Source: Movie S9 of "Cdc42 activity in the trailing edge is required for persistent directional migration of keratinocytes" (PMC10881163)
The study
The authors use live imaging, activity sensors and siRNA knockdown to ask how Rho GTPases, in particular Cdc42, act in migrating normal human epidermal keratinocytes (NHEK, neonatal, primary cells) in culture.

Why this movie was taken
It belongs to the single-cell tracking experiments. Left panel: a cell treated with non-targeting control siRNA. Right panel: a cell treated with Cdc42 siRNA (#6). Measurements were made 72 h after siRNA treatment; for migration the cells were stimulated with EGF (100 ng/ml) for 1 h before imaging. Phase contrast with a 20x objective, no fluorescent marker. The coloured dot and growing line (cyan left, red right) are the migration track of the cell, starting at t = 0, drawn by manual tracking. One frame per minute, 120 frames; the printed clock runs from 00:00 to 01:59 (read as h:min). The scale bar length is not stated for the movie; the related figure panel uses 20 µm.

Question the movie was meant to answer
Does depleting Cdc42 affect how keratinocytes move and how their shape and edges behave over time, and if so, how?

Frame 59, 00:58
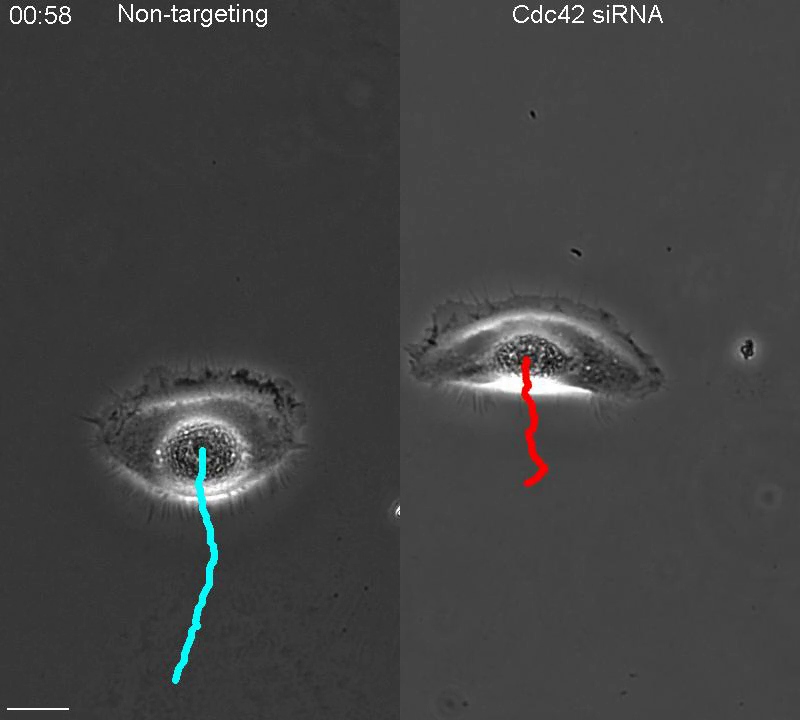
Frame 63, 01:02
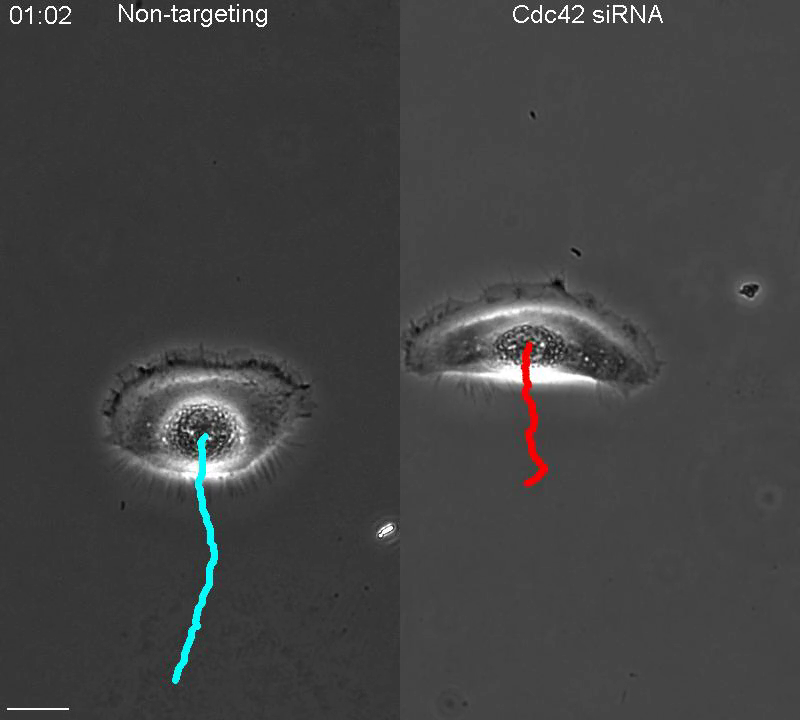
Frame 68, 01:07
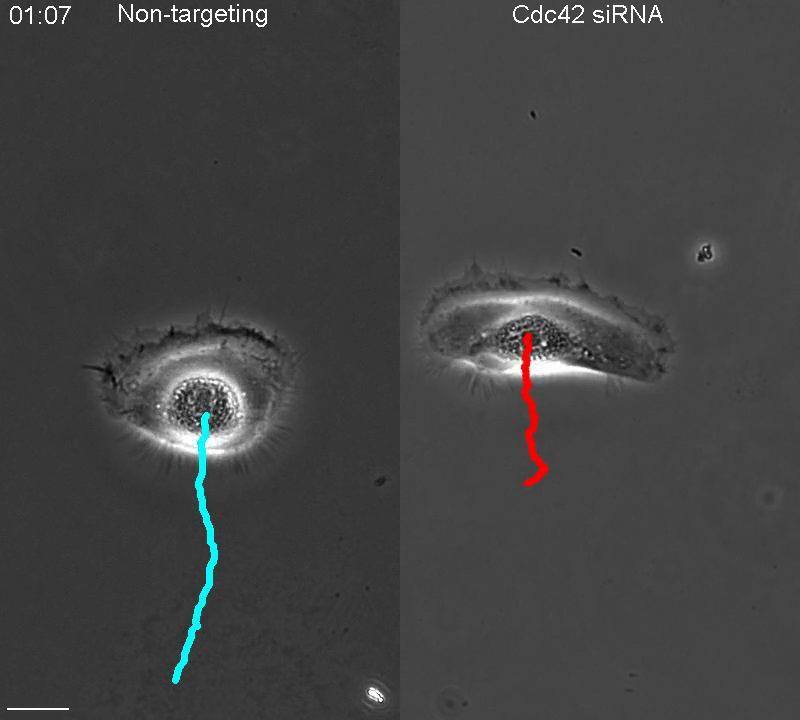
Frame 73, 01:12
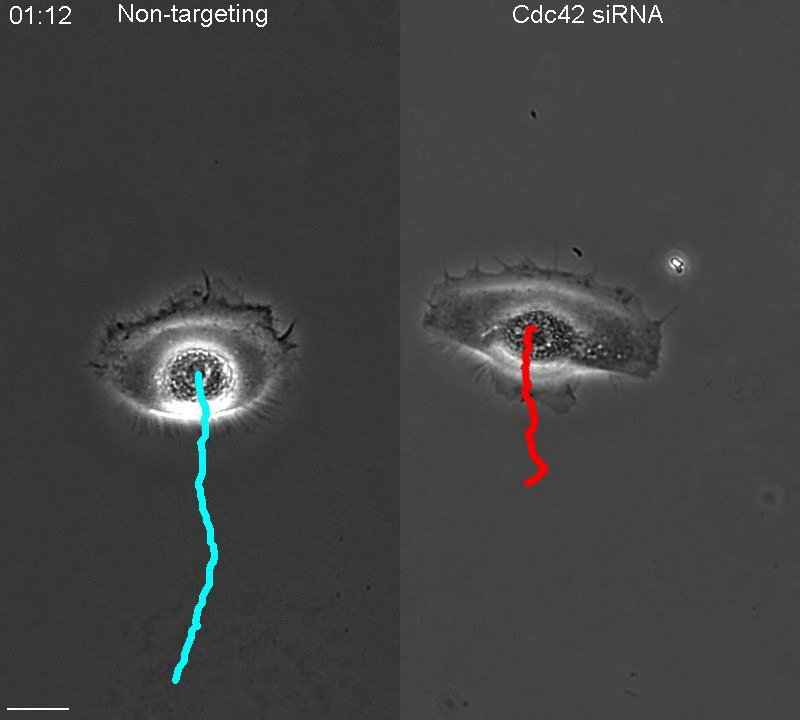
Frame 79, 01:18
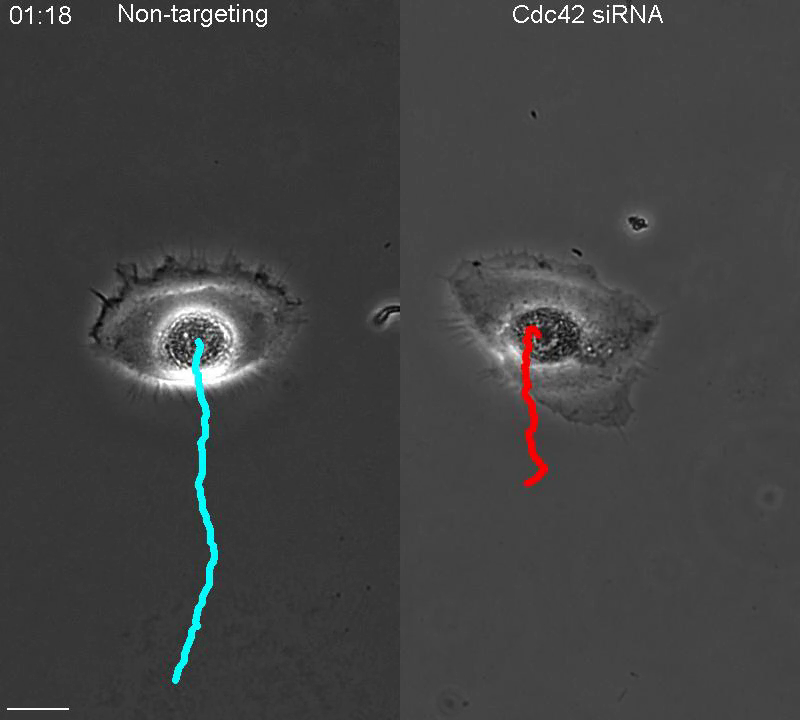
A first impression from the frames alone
Forward slowing and sideways bias appear before the rear visibly opens. Seen: the nucleus slows from about 00:58. By 01:07 to 01:11 one tip has withdrawn slightly while the opposite tip has moved outward, so the crescent slides toward the side to which it later turns. The clear rear lobe comes only around 01:09. Inference: left-right symmetry may break first, with the rear breakout as a later consequence or permissive step. That would reverse the simple order 'rear restraint fails, then the cell turns'. A small flattening of the rear at about 01:07 overlaps the shift, so the order is suggestive only.

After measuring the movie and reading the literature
Sideways shift before rear opening not established
In one skin cell lacking Cdc42, the nucleus and the back edge slowed before a new protrusion burst from the back, but in one of its two such events the sideways shift could not be timed against the first rear change, and in the other the tip withdrew only after the rear protrusion.

The tests this claim most needs, a myosin or traction signal and more cells, cannot be run here. Two tests that could be run weaken simple readings. Thinning of the bright rear flank, which I had taken as early rear failure, is also detected on many frames in the control cell, which never breaks out. And of four slow episodes in the depleted cell, one was followed by a new breakout.

Everything below concerns one depleted cell with two breakouts, beside one control.

Before the second breakout the nucleus slows from about 4.9 px per frame near frame 50 to about 1 near frame 63, then partly recovers. The rear edge at the future lobe slows to a stop by frame 69. The front edge does not slow in step, and the left rear speeds up again. 'Forward slowing' therefore describes the nucleus and part of the rear, not the whole cell.

The sideways shift is real: 12 px between frames 64 and 69, more than this cell showed just before. The control shifts as much without turning, and the left tip is against the cropped border from about frame 57 to 65.

Which came first? The clear lobe appears at frame 70, after the shift. Left-flank thinning starts between frames 62.5 and 66, depending on threshold. It overlaps the right-tip interval in four of six fits; in two of six the tip is earlier by about 3 min. The flank recovers as the lobe appears elsewhere along the rear, so thinning and lobe may be separate. This event is undecided.

The first breakout goes the other way: the rear lobe starts at about frames 6-7.5 and the lower tip withdraws at about 9.5-10, in three of three fits. Slowing precedes that lobe in two of three fits, with only minutes of record before it. Tip-first order is thus established in 0 of 2 breakouts.

Movies S2 and S8 cannot test the order.

Figure 4D shows this cell, labelled 'Ectopic protrusion' and then 'Change of direction'. Weaker contraction is a natural cause, but it is untested here, and Figure 3D marks reduced net flow as significant only for siRNA #5, whereas this cell received #6. The nearest paper on order, a turning model, already lets asymmetry and slowing grow together.

What remains is the timing of one slowing before one rear breakout. Symmetry breaking first is not excluded for the second event, but it is not supported.

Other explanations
1. Left-right symmetry breaks first. About 20%. For: in 2 of 6 thinning fits the right tip moves first, the shift exceeds this cell's earlier range, and the clear lobe is later by 5 min or more. Against: 4 of 6 fits overlap, the left tip is cropped, the control shifts as much without turning, and in the first breakout the lower tip first moves outward (126 to 137 at frames 7-9), away from the later turn, and withdraws after the lobe.
2. Slowing and shift are fluctuations coinciding with the breakout. About 30%. For: of 4 slow episodes found in the depleted cell (12-14, 22-32, 60-65, 112-117), only 1 was followed by a new breakout. Against: 0 episodes in the one control; the last is cut off by the movie's end, the first two follow the first lobe, and the detector has no baseline before the first breakout.
3. Artefact of cropping, ink or segmentation. About 10%, for tip onset mainly. Against for slowing: two tracks agree in the depleted cell. They disagree in the control at frames 57-63, where ink growth dips to 46.5 but my track is fast.

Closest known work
PMC10881163 (source, opened): same cell, breakout and turn; lacks the timing before the lobe. PMC5705165 (opened by keyword), nearest on order: a model in which left-right asymmetry of myosin and shape reinforce each other and a cell can slow just before axial symmetry is lost; no Cdc42, no rear lobe, steady rotation. PMC6396918 (opened by keyword): keratocytes near neighbours change direction before their traction dipoles turn; different trigger. PMC7380942 (opened by keyword): front-rear GTPase waves; ROCK inhibition and competing lamellipodia; no turning order. PMC3086868: search abstract only. Left as new: frame-by-frame timing of slowing before one rear breakout in one cell.

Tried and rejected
Flank thinning as the first sign of rear failure: rejected as specific, since it fires on many control frames and recovers before the lobe. Slowing as a warning sign: 1 of 4 episodes. Ordering by hinge fit: threshold-dependent; the ranges are fits within 25% of the best error, not confidence intervals. Tighter segmentation lost the right tip after frame 70, so the looser outline was used. The upper tip in the first breakout sits near the edge of my rotated window and was not used. S2 and S8 gave no test of order. Literature searches found no matching timing.

